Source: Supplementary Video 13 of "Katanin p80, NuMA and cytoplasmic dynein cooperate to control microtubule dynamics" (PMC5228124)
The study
KATNB1 mutations cause microlissencephaly, a small brain with abnormal cortical folding. The authors study what p80 does in microtubule organisation, cell division and neuronal migration, using purified proteins, cultured cells, mouse embryonic brains and patient-derived human stem cells.

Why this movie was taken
It is the wild-type control of a 2D cell motility assay, for comparison with neural progenitor cells (NPCs) from a patient with a KATNB1 mutation (c.1A>G, Δ1-56 aa). This file should show only the wild-type human NPCs, made from induced pluripotent stem cells and plated on Matrigel-coated dishes. Imaging was on an Olympus IX83 inverted live-cell microscope; for the analysis, cell centres were tracked by hand. Single greyscale panel, apparently transmitted light (phase-contrast-like; the mode is not stated), with no fluorescent marker mentioned. No clock is visible in the frames supplied; frame interval and total duration are not stated. Scale bar (white, lower left) 20 µm.

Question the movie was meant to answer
How do individual wild-type NPCs behave over time on a flat substrate, in position and in shape?

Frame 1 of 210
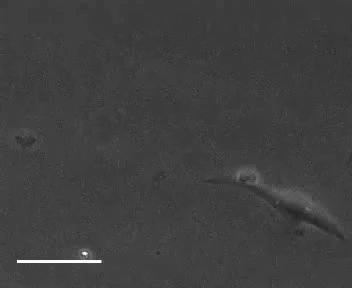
A single wild-type neural progenitor lies attached to the Matrigel in a spindle shape, about 35 µm from tip to tip, with no neighbour touching it. The swollen middle probably holds the nucleus. One end draws out into a slender process and the other tapers more abruptly, so the cell is already elongated along one axis, but a still frame cannot say which end leads. The small haloed body against the slender process could be debris or a cell fragment, and the scattered specks look too small to be cells.

In migrating cells generally, actin polymerisation pushes the leading edge forward, integrins grip matrix proteins such as the laminin in Matrigel, and actomyosin contraction pulls the rear free. Microtubules stabilise long processes, carry cargo and, with dynein, couple the nucleus and centrosome to the advancing front. Katanin severs microtubules through its p60 subunit, while p80 regulates and targets it, so p80 could influence how a progenitor extends, retracts and turns. None of these molecules is labelled here; only cell shape and position can be read.

This control will show how far a cell with intact p80 travels, how often it changes direction, and how it remodels its processes without neighbours or a radial glial scaffold to guide it.

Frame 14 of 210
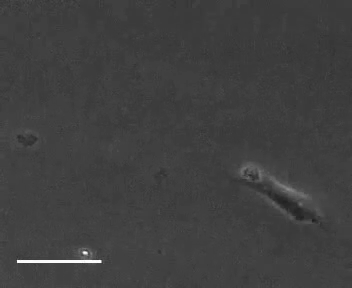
The progenitor is testing and withdrawing protrusions while its body barely moves. First the slender process shortens toward the haloed body and a new side branch pushes out from the cell's middle, making the cell three-pointed while the opposite process bends and thins. Then the side branch and that opposite process are both pulled in, leaving a compact spindle about 24 µm long, against roughly 35 µm at the start. Its middle has shifted only about 2 µm, so this is remodelling rather than travel.

The darker body with a brighter edge suggests the cell has thickened as cytoplasm flowed back from the arms. Probably actin growth built the side branch, its adhesions failed to hold, and actomyosin contraction drew it in, with microtubules in the arms shortening or being cleared; none of this is labelled. Early rounding for division is possible, but the cell remains elongated. The shape changes arrive in steps between near-identical frames, perhaps repeated exposures, so retraction speed cannot be read.

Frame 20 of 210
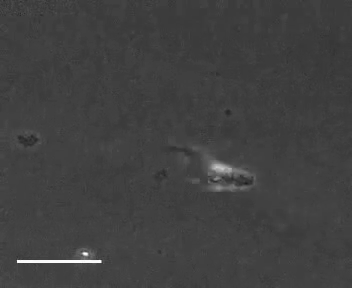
The progenitor has switched from remodelling in place to real travel. It first contracts into a straight, bright-edged spindle and draws out a thin process at the end away from the haloed body. One step later that process is gone. The cell body has shifted about 14 µm overall, toward and past the haloed body's former position, shortened to about 11 µm, and now has a slender process ahead of it.

The end that had just extended therefore became the rear, so a new protrusion does not predict direction. Probably the forward process gripped the Matrigel while the rear adhesions let go, and actomyosin tension pulled the body, and presumably the nucleus, forward. The brighter, shorter body fits a thickened cell, although compression blurs its outline. Detachment and drift is less likely given the process extended ahead.

The haloed body shifts about 3 µm with the cell's tip in the first step and has left its old place by the second, so it is probably attached to the progenitor rather than fixed to the Matrigel. Each image is repeated for four or five frames and the interval between images is unstated, so the speed of the move is unknown.

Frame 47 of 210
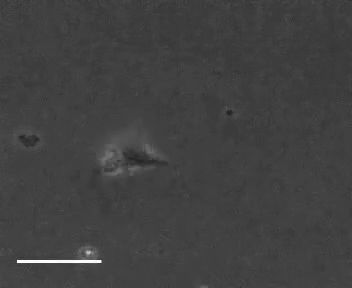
The progenitor pulls itself along its leading process, then slows and samples new directions. It first stretches into a three-pointed shape with a process of about 18 µm, and the body then advances roughly 15-17 µm to where that process's tip had been. The tip probably held firm on the Matrigel while actomyosin contraction, perhaps with microtubule-dynein pulling on the nucleus, drew the body up.

Travel then slows to a few micrometres while the cell raises a process of about 15 µm almost at right angles to its path and extends another arm forward. The sideways process is largely lost by now, leaving a broad front and a tapered tail pointing back along the path, so the cell kept roughly its original heading. Net advance is about 24 µm. Some protrusions are withdrawn, then, but the one that lasts can set the direction.

The haloed body, granular and about 5 µm across, is carried along: it sits on the stretched cell's flank about 12 µm from where it last showed clearly, and a ringed body of similar size is later near the front. It is therefore probably the same attached fragment or debris, inside or on the cell, rather than a new vacuole or bleb, although compression hides it in the images between.

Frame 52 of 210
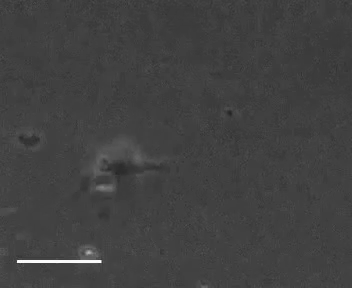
The progenitor resumes its advance, leaving its rear attached while the body moves forward. In a single step the cell body shifts 4-5 µm toward the front and to one side of its earlier path, while the tip of the trailing process stays within about 2 µm of its old place. The tail has therefore been drawn out into a thinner, longer arm, making the cell's dark axis about 16 µm long. Probably the rear adhesions still hold the Matrigel as traction at the front, perhaps helped by microtubule-dynein pulling on the nucleus, moves the body.

The remnant of the sideways process sinks back into a low, rounded margin, so that direction seems to be abandoned. A lobe about 5 µm wide lies on the opposite side of the front. Its size, bright rim and position near the front fit the carried haloed body better than a new protrusion, though compression leaves it blocky. A faint structure now shows at the field edge ahead of the resident, possibly another cell arriving. The next step should show whether the tail releases.

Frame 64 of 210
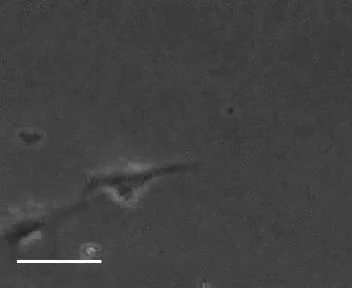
The progenitor meets a second cell, probably another progenitor, so it is no longer isolated. The newcomer enters along its own curved process, whose tip first stops about 10 µm short of the resident's front. Its body then moves several micrometres closer, and a faint, thin process now spans the gap to the resident. Which cell built that last stretch is unclear, and the image cannot separate true contact from overlap.

The resident barely travels. It stretches to about 27 µm, and its tail, instead of releasing, lengthens by about 7 µm away from the newcomer. Growth at the rear could be early repolarisation, with actin and microtubule growth shifting to the far end. Many cells repolarise this way on contact (contact inhibition of locomotion), but here about half of the lengthening preceded visible contact. The bright-rimmed bulge on one side of the cell's middle is probably the carried haloed body, now several micrometres further back relative to the front, rather than the nucleus. Surface flow or the cell stretching past it could produce that shift.

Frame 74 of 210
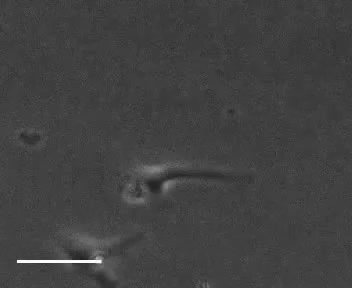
The resident progenitor reverses its polarity and starts moving away from the newcomer, so its former tail is now its leading process. It first straightens into a spindle with its bulge drawn back into line, and the link between the cells is no longer visible, while the far process extends about 5 µm. The end facing the newcomer then pulls in by 10-11 µm, and the body ends about 7 µm further away behind a leading process about 21 µm long. Probably the near adhesions released and actomyosin contracted that end, while actin and microtubules supported the far arm. The ringed, granular body at the withdrawn end is probably the carried haloed body again.

This strengthens the case for contact inhibition of locomotion. In neural crest cells, protrusions collapse and matrix adhesions are lost near the contact before the cells repolarise (PMC5988567). One encounter cannot exclude spontaneous reversal, and the newcomer does not retreat: it advances about 13 µm overall and branches, with one arm ending about 8 µm short of the resident.

The newcomer also picks up a particle. A small bright body that had lain almost still in open Matrigel since the start shifts about 1 µm toward the newcomer as the cell reaches it, then moves about 3 µm onward with it, so the cell has probably captured it on its surface.

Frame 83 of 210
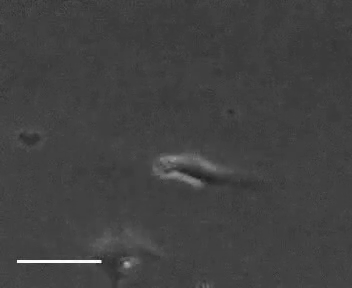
The resident progenitor completes another pull away from the newcomer. It first stretches to roughly 39 µm: the leading tip gains about 3 µm, while a thin trailing process reappears at the opposite end. That process is then lost and the rear pulls in by about 12 µm, bringing the bright-edged body roughly 8-10 µm forward while the leading tip barely moves. Probably front adhesions held while rear ones released and actomyosin contracted the rear; the blunt rear and long front process fit this. The carried haloed body no longer projects to one side: it first overlies the cell's middle and is then at the blunt rear, moving forward with the cell.

The newcomer also changes: its arm toward the resident gives way to a broad, low-contrast fan, probably a spread lamella. The gap between the cells widens to about 15 µm, so the reversal has lasted beyond the encounter, though persistence alone does not prove that contact caused it. The captured bright particle is carried a further 7 µm with the newcomer, which confirms that it is attached to the cell, though not whether it has been engulfed.

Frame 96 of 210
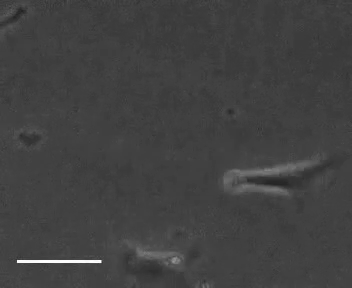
The resident progenitor is now migrating persistently away from the newcomer, alternating rear retraction with front extension. The rear first pulls in about 9 µm while the front tip nearly holds, shortening the cell to about 19 µm with a broad, two-cornered front. The front then extends about 14 µm and forks, while the rear stays put. Finally the rear advances another 9 µm and becomes blunt, with the lower branch reduced and the upper one leading. The ends thus take turns gripping, probably through alternating adhesion turnover, actin-driven protrusion and rear actomyosin contraction. The ringed, granular body sits at the trailing end at every step. It looks like the haloed body present from the start, carried along, rather than rear cytoplasm rounding up afresh each time.

The newcomer swaps its fan for a pointed process, shortens it, and grows a side arm that is then largely lost. It shifts the way the resident is heading but falls behind, leaving a gap of about 20 µm. Its captured bright particle moves with it about 12 µm. A process, probably of a third cell, enters far behind the resident.

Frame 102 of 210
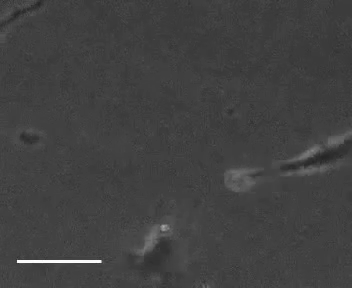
The resident progenitor keeps moving away from the newcomer but now stretches away from its own rear. Its upper branch takes over as the leading process and passes beyond the field, while the lower branch is absorbed into a side bulge, so the fork resolves into one heading. The rear narrows behind the body, with the ringed, haloed body, 5-7 µm wide, at its end. The body's dark rear margin then advances about 5 µm while the haloed body slips back 2-3 µm, so the rear is drawn out into a thin neck. Part of that neck is faint in this frame, but this is a compression effect and the connection is intact. Probably adhesions at the rear tip hold, or the carried body drags there, as front traction and actomyosin pull the cell on, thinning the neck into a tether.

The newcomer turns toward the resident's path, sends faint processes that way and then partly loses them; the bright particle moves with it about 8 µm. The third cell's process lengthens into view by about 4 µm.

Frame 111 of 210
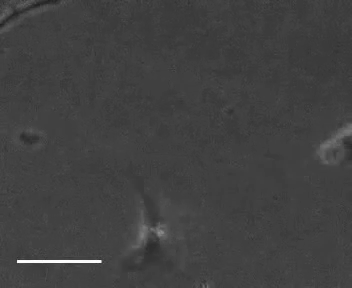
The resident progenitor retrieves its trailing tip and the haloed body at its end, instead of shedding them, completing another cycle of stretch and rear release. The haloed body is pulled forward about 13 µm and then another 10 µm in the next step, while the neck shortens and widens into the cell body. Probably the rear adhesions released and actomyosin contraction, with elastic tension stored in the stretched neck, reeled the rear in. Most of the cell has now left the field, so its front can no longer be read.

The newcomer does not follow. Its body and attached bright particle move less than about 2 µm, but a stub beside the particle grows into a thin process about 14 µm long, pointing across the resident's path rather than after it. This weakens the idea that it was turning to pursue. The third cell's process bows and extends several micrometres further into view.

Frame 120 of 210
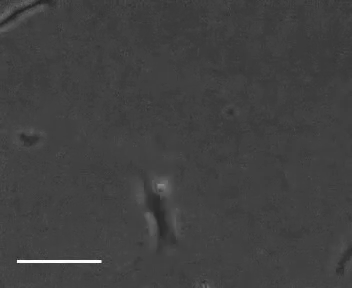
The newcomer now moves along the process it had just grown, turning that exploratory arm into its direction of travel. Its spread, branched rear is gathered in and the cell becomes a narrow spindle, losing sight of most of the front process. One step later a thin process reappears ahead, making the cell about 18 µm long with a small rear fork. Probably the front adhesions held while rear ones released and actomyosin contraction drew the cell together, followed by renewed actin-driven extension.

The bright particle advances about 7 µm and then 4-5 µm more, ending beside the front, so it keeps pace with the newcomer, though whether it is on the surface or inside is unknown. This heading crosses the resident's path, confirming that the newcomer is not following.

The resident's rear is pulled forward 4-5 µm and then leaves view. While it is still visible, a process enters about 25 µm to one side of its exit. This more likely belongs to another cell, although a long arm of the resident cannot be excluded. The third cell's process straightens.

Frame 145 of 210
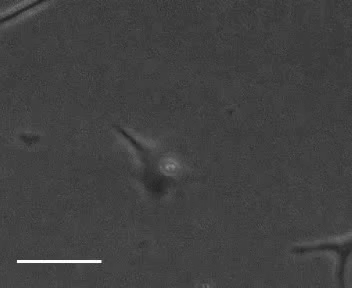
The newcomer completes another cycle of extending a process and then pulling the body after it. Its rear fork merges into one tail, and the leading process grows over three steps by about 18 µm, bending toward the third cell's side. With the tail almost stationary, the cell reaches about 33 µm. The leading process then shortens and shifts, and the rear is pulled in by 9-10 µm in one step, leaving a blunt cell about 20 µm long. The largest extension step, about 8 µm, is nearly as big as the retraction, so the two phases differ in which end moves, not clearly in speed. Probably actin and microtubules built the process against a gripping tail, then rear adhesions failed and actomyosin contracted. Small side stubs, as before, do not redirect the cell.

The bright particle moves about 5 µm forward while the process grows past it, so it probably rides on the cell body, not the front. As the rear pulls in it shifts 3-4 µm sideways and ends on the cell's flank.

The cell whose process entered last, probably not the resident, branches and extends an arm of about 12 µm into the open Matrigel. The third cell's process hardly changes.

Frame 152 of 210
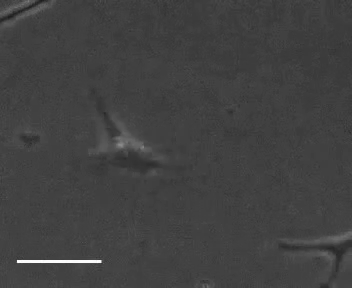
The newcomer advances again while it widens, gripping the Matrigel on several sides rather than running as a simple spindle. Its leading process first extends about 4 µm, the body follows by 3-4 µm, and faint arms emerge on both flanks. In the next step the tip gains about 6 µm more and swings by 10-20°, while the body moves up another 4-5 µm. The rear bulk is drawn in and now lies across the path between two flanking arms, about 23 µm from tip to tip. Probably actin-driven protrusions form new side adhesions as actomyosin contraction pulls in the old rear. Front and body move together here, unlike the earlier extend-then-pull cycle. These arms are larger than the earlier stubs and could redirect the cell.

The bright particle moves forward with the cell by 6-7 µm at each step, then appears as separate patches; compression leaves flattening, breakup or overlap with the cell's bright edge unresolved.

The branched cell's arm extends about 4 µm, then gives back 1-2 µm, while its side branch thins and bends. The third cell barely changes.

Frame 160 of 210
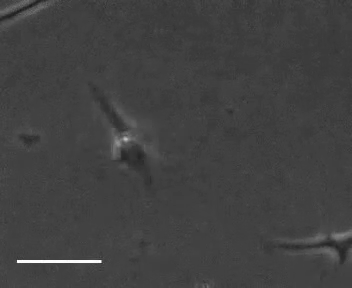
The newcomer abandons both flanking arms and returns to a two-ended spindle on its existing heading, so the arms I thought might redirect it did not. The cell gathers its crosswise bulk in one step into a compact body about 6-7 µm wide, with a short tail behind. The leading tip gains only 1-2 µm and the body's centre shifts little, so this is repolarisation more than travel. Probably the side adhesions failed and actomyosin contraction drew that cytoplasm inward while the front kept its grip. The tail could be new or the swung remnant of one arm; a faint trace of that arm fades last, perhaps as compression residue.

The bright patches now cluster between leading process and body, weakening the case for breakup.

The branched cell makes a similar choice: its side branch shortens by about 6 µm while its main arm gains about 2 µm and thins at the tip. The third cell barely changes.

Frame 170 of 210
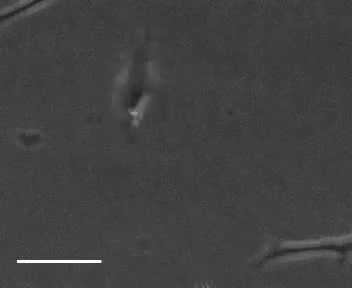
The newcomer pulls its rear forward and then changes course without touching another cell, settling about 30-40° off its old heading and away from the third cell's side. The tail and dark bulk are first drawn in by about 10 µm in one step, probably by rear adhesion release and actomyosin contraction. At the same step a separate dark patch appears off to one side ahead. In the next step the cell's axis swings by 45-60° and its broad front reaches that patch. The front then narrows and reaches roughly 10 µm further, for a net body advance of about 14 µm. The patch was probably the edge of a thin, low-contrast actin-driven lamella whose adhesions steered the turn, although compression may exaggerate its isolation.

The bright particle barely moves as the bulk passes it, then trails the rear by steps of about 5 and 4 µm. It reappears as one round body, which argues against breakup.

The branched cell's main arm gains about 4 µm with a hooked tip, which then splays and partly draws back, as if sampling the Matrigel. The third cell barely changes.

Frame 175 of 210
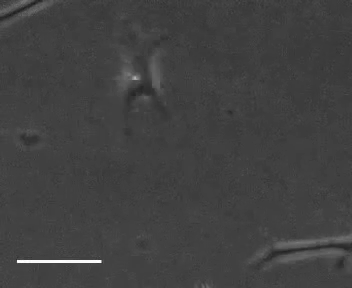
The newcomer slows its advance and spreads its grip, forking at both ends while its dark rear mass advances only about 2 µm. In one step the single leading tip and two faint trailing strands become an X shape, with two front branches and two rear strands of about 8-10 µm. Probably actin-driven protrusions are sampling two headings in front, while the rear strands are retraction fibres or thin tails still held by adhesions as cytoplasm draws forward. The fork could set up another turn, but the newcomer has dropped several side arms before, and compression blurs these thin parts.

The bright particle moves about 8 µm forward, from behind the rear to the newcomer's flank, although the dark mass barely moves. It is therefore probably held at the cell surface and pulled along it, or carried forward inside the cell, rather than fixed relative to the bulk.

The branched cell's splayed tip consolidates into one bent end, gaining perhaps 1-2 µm, so the sampling favoured one arm. The third cell barely changes.

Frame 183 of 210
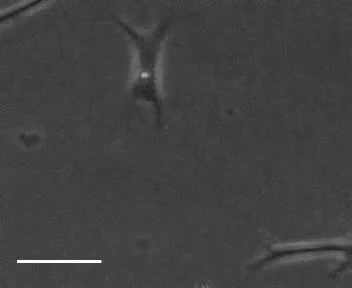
The newcomer settles its rear into a single tail but leaves its front undecided between two headings. In one step one of the two rear strands is lost and the other remains as a tail about 6 µm long, while the dark bulk rounds up into a compact mass about 6 µm across, with hardly any advance. Probably one set of rear adhesions failed and actomyosin contraction drew that cytoplasm in, while the remaining tail still grips.

In front, the fork sharpens into a Y as both branches become denser, with tips 11-13 µm apart that reach only about 2 µm further. Two arms pulling on a shared stalk would hold the body in place until one lets go, so this looks like loading for a move, though neither arm is yet dominant.

The bright particle shifts only 2-3 µm, from the flank to the midline. The branched cell's side branch becomes more distinct and its main tip reaches perhaps 1-2 µm further; the third cell barely changes.

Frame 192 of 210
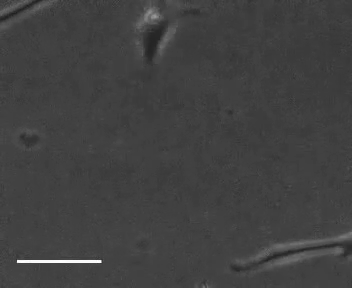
The newcomer breaks its stalemate: the tail lets go and the body surges forward, as the loaded Y suggested. In one step the tail is lost, the bulk's rear edge advances about 5 µm, and the Y is replaced by a slanted spindle leaning toward one former arm, with only faint stubs at its sides. In the next the rear gains another 3-4 µm and the cell becomes a wedge with a broad front and blunt rear. Probably rear adhesions failed and actomyosin contraction drew the body up against a front that still gripped. The front now leaves view, so its final heading cannot be judged. A thin dark patch ahead on that same side could be a lamella edge or process tip.

The bright particle, now ringed, travels about 14 µm, more than the rear edge, so it again shifts forward relative to the cell's bulk.

The branched cell extends its main arm steadily by 4-5 µm while its side branch shrinks to a stub, so one arm now dominates. The third cell barely changes.

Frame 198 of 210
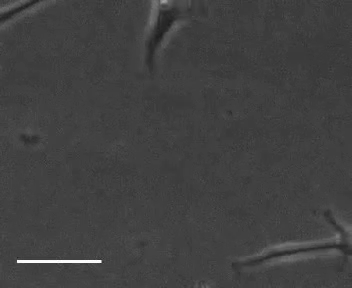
The newcomer draws its rear out into a long tail again, then partly reels it in, so the last surge did not finish clearing its rear. In one step the blunt end becomes a tapered, curved process whose tip lies about 6 µm back along the path, while the bright particle moves about 5 µm toward the front. In the next step the tail shortens by 4-5 µm and its base thickens. Probably actin-driven protrusion pushed a new process backward, or cytoplasm refilled a thin attached fibre too faint to see, before rear contraction drew it in. A brief reversal of polarity is possible, but with the front out of view the cell's heading cannot be confirmed.

The branched cell stops extending: its main tip splays without advancing, while a new arm of about 8 µm appears near its base, on the opposite side from the old stub, which is also slightly longer. Its main arm's dominance, noted last time, is therefore not settled. The third cell barely changes.

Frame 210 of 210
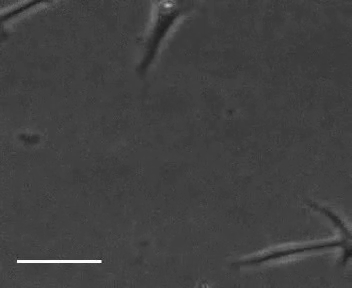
The newcomer lengthens its rear again and then takes it back in, so it ends by remodelling rather than travelling. In one step the tail extends about 5-6 µm further back, while the bright particle slips back about 4 µm. In the next the dense tail shortens by about 5 µm and the particle returns about 3 µm. The tail tip ends only 2-3 µm to one side of where it began. Backward flow of cytoplasm or a brief weakening of polarity could explain this, with adhesion release and actomyosin contraction then recovering the tail. A faint strand beyond the tip fits a retraction fibre, though compression could leave such a trace.

The branched cell invests in its newest arm, which grows about 5 µm, then thickens and bends; its main tip loses its splay without advancing. The third cell shows a short side stub, its first clear branching. Even with intact p80, these progenitors alternate travel with remodelling that covers little ground, and repeatedly sample new directions.

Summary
Wild-type progenitors move by building processes, gripping the Matrigel and then pulling the body and rear forward. Probably actin drives protrusion, microtubules support the arms and actomyosin retracts the rear, but none of these is labelled. No clock is given, so times are frame numbers. The 210 frames hold only about 46 different images, each repeated four or five times, so stillness between steps is not a pause by the cell.

The resident first remodels in place (1–14), then travels (20–52), its middle ending about 40 µm from its start. Around frame 64 it meets a newcomer; by 74 it has reversed, and it migrates away, alternately extending its front and retrieving its rear (83–111), until it leaves view by about 120. It carries a haloed, granular body about 5-6 µm across.

The newcomer does not follow. It picks up a small bright particle (65–83), turns along a new process (111–120) and crosses roughly 50 µm by 210, with dropped side arms (152–160), a turn without visible contact (170) and a forked stalemate ended by a surge (175–192). It ends extending and retracting its rear (198–210). A branched cell, probably not the resident, samples several arms, while a third cell shows mainly one steady process.

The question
Partly answered. Individual wild-type progenitors alternate travel with remodelling in place, hold a heading over several cycles, and can reverse or turn. They switch between spindle, three-pointed, forked and compact shapes, often with little net travel (1–14, 175–183, 198–210). Travel comes mostly when the rear releases (20, 74–111, 170, 192). Some processes set direction (47, 111–120); many are withdrawn (14, 160).

Speed cannot be read, because the interval between images is unstated, and steps of up to about 10 µm fall between successive images. Only two cells can be followed through most of a journey, both leave the field at least partly, and no division was seen. The movie alone says nothing about the effect of the KATNB1 mutation, which needs the patient cells.

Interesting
First, the resident reverses after meeting the newcomer (64–74) and keeps going (83–111). This could be contact inhibition of locomotion; in neural crest, N-cadherin contacts trigger local loss of matrix adhesions and repolarisation (PMC5988567). Confidence is moderate to low: one encounter, and about half of the rear growth preceded visible contact. Many collisions could be compared with turns of isolated cells, with N-cadherin or Eph signalling blocked.

Second, the newcomer collects a particle. A bright body moves less than 1 µm per image until the cell reaches it (65–69), then travels with that cell to the end, at times shifting along it by about 8 µm (175). Confidence is high for capture and low for uptake; surface flow or transport inside the cell could move it. Coated or pH-sensitive beads with a membrane dye would separate these.

Third, the resident's rear is stretched into a thin neck with the haloed body at its end, then reeled in without being shed (102–111). Similar size and texture make this body most likely one attached fragment carried since frame 1, though compression hides it at times. Rear release, perhaps with the load it carries, may therefore limit travel. Confidence is moderate. Labelled paxillin, myosin II and microtubules, with mild myosin inhibition, would test this in wild-type and patient cells, comparing cells with and without carried bodies.

